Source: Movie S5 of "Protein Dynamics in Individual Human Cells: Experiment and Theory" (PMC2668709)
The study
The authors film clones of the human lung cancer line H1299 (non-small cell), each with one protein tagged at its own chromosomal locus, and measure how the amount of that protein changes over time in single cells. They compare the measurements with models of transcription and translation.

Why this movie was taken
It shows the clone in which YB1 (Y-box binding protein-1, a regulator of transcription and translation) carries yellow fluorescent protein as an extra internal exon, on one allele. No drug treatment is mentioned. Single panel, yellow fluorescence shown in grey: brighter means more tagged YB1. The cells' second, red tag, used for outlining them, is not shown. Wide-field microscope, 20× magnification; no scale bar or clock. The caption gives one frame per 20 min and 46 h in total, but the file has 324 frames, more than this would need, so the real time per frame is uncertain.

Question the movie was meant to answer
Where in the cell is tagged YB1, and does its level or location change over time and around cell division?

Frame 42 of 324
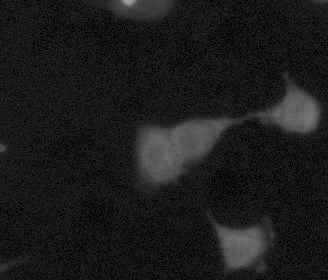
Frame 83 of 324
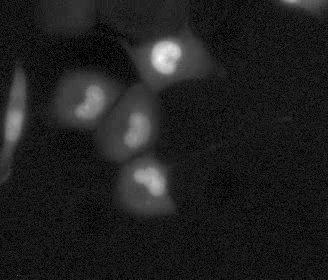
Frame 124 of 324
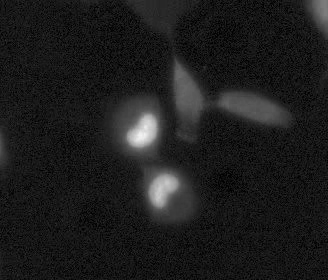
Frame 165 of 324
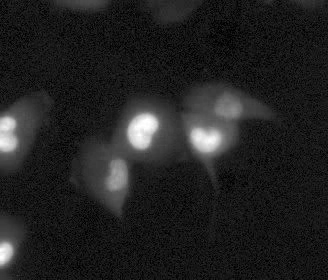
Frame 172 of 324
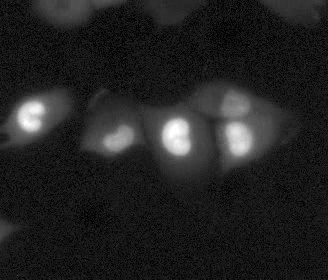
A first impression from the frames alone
Nuclear return may coincide with loss of the intercellular bridge. The first upper pair is still joined by a thread at 56; by 65 the thread is gone and faint nuclear enrichment has begun. The pair born near 110 still shows a faint thread at 139, none at 148, and a faint nucleus at 157. The central pair loses its thread by about 226 and returns YB1 early, about 30 frames after birth. The lower last pair is still joined at 310 (transmitted light, per the notes) and is only slightly enriched at 324. Abscission timing could therefore be linked to the switch, or both could follow one early-G1 clock. A cytoplasm still shared through the bridge could also help sisters stay matched. The threads may instead be retraction fibres.

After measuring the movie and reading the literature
Bridge loss does not reliably time YB1's nuclear return
In four of five dividing pairs that could be timed, the thread joining the daughters broke within several frames of the moment YB1 began to collect in their nuclei, but the fifth pair waited about 20 frames, and across the pairs the match was no better than chance.

The experiments that would settle this, cutting or holding bridges and marking the midbody in many pairs, cannot be run on this movie. The test that could be run, on five timed pairs of eight seen, does not support the proposed link.

After mitosis YB1 fills the whole cell, and only later does the nucleus brighten. Newly divided sisters also stay joined for a while by a thin thread. The first reader suggested that the nucleus refills when the thread is lost. Both events are real.

I scored threads in the matched transmitted-light movie (S4) and nuclear enrichment separately in YFP. In four of five timed pairs enrichment began close to the break: 0, 1, 5 and 6 frames after it, and never more than 9 frames away over 54 analysis settings. In the fifth, at the left edge, a taut thread is present at 217 and gone at 218, yet enrichment starts about 20 frames later (17-25). A separate forked fibre, fading from view near onset, would have given a false match.

The reader's first example fails: the upper pair is still joined at 62, then the sisters crawl together, so no break is seen, and one sister is already enriching. The central pair breaks at 219-220, not 226. The lower last pair still shows a line at 322, with no clear onset by 324.

Across the five pairs r is 0.26 (0.12-0.46 over settings). Timing from the break reduces scatter in only 13 of 54 settings. With two censored pairs rho is 0.54, p 0.12. Against my reading, dropping the exception gives rho 0.83, p 0.03, and r about 0.87 in the remaining four; that is post hoc, but it means a loose shared clock is not excluded.

Sister matching does not need a bridge in the pair that tests it: the left-edge sisters turn on within 1-2 frames of each other long after being cut, although this difference can reach 9.5 frames under other settings. Cause and mechanism are untested.

The paper already shows the nuclear part: Fig S2 plots nuclear YB1 rising from about 20% of the cycle, Fig 1A shows one cell, Figs 2, 5 and 7 treat accumulation from onset. Here a cycle lasts about 170-190 frames by eye-followed lineages, so 35 frames is also about 20% (inference). Nothing examined compares this with bridges. The nearest other paper opened, PMC7072210, sees YB1 leave the nucleus at mitotic exit but return in late G2/M, with no bridge timing.

Limits: one field, hand-seeded cells, no midbody marker, uncertain frame time (46 h in captions, 92 h in Text S1).

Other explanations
1) Shared early-G1 clock giving a loose correlation. For: rho 0.54 with censored pairs, 0.83 without P4. Against: P4; n=7, p 0.12; exclusion is post hoc. Needs many pairs. About 13%.

2) Severing triggers YB1 return. For: 4 of 5 pairs close in time. Against: P4 waits 17-25 frames; P1 enriches while joined; P2 and P7 gaps straddle zero. Needs laser cutting or delayed abscission, not run. About 3%.

3) Shared cytoplasm keeps sisters matched. For: in 4 of 4 pairs with both sisters fitted (P3-P6) call-27 onsets differ by 0-3 frames. Against: P4 sisters match (1-2 frames) about 20 frames after being cut, and P3, P5 turn on after cutting. But sister differences depend on settings (up to 9.5 frames in P4, 7 in P5), so matching itself is only approximate. Common inheritance suffices. About 3%.

4) Scoring misled by fibres or convergence. True in 2 pairs: the P4 thread seen at 218-243 is a forked retraction fibre that disappears near onset; P1's 'loss' is the sisters meeting. P2's attachment is inferred, so one of the four matches may also be wrong.

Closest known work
PMC2668709 (source, opened): same cells and protein; low nuclear YB1 after division, later nuclear accumulation, variable onset. No bridge comparison in the passages and figures read.
PMC7072210 (opened, passages): transfected YB1-EBFP2 in A549 FUCCI cells, live imaging; YB1 leaves the nucleus at mitotic exit, cytoplasmic/perinuclear in G1, enters in late G2/M. Same: exit after mitosis. Differs: much later return; no bridge timing.
PMC8745666 (abstract only): S209 phosphorylation inhibits YB-1 nuclear entry.
PMC8699595 (abstract only): abscission checkpoint review, no YB1 link in the abstract.
Left as new: only an unproved, possibly absent, loose timing relation between bridge loss and YB1 return.

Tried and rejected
Scoring bridges in YFP: too faint and confused with fibres. Fixed ratio threshold of 1.5: late in pale cells and contaminated by bright neighbours (P8L; P3L at 134-136; P5D), so hinge fits were used. P5D onset is unstable (217-229.5 over settings) because of its bright neighbour. P1R: shape-confounded. P4 fibre to about 240 as the bridge: rejected, separate free-ended branch. P6: no scorable break. Excluding P4 to reach p 0.03: rejected as post hoc. PRC1 clone as midbody timer: cannot report YB1. Literature searches: nothing linking abscission time to YB1 return.

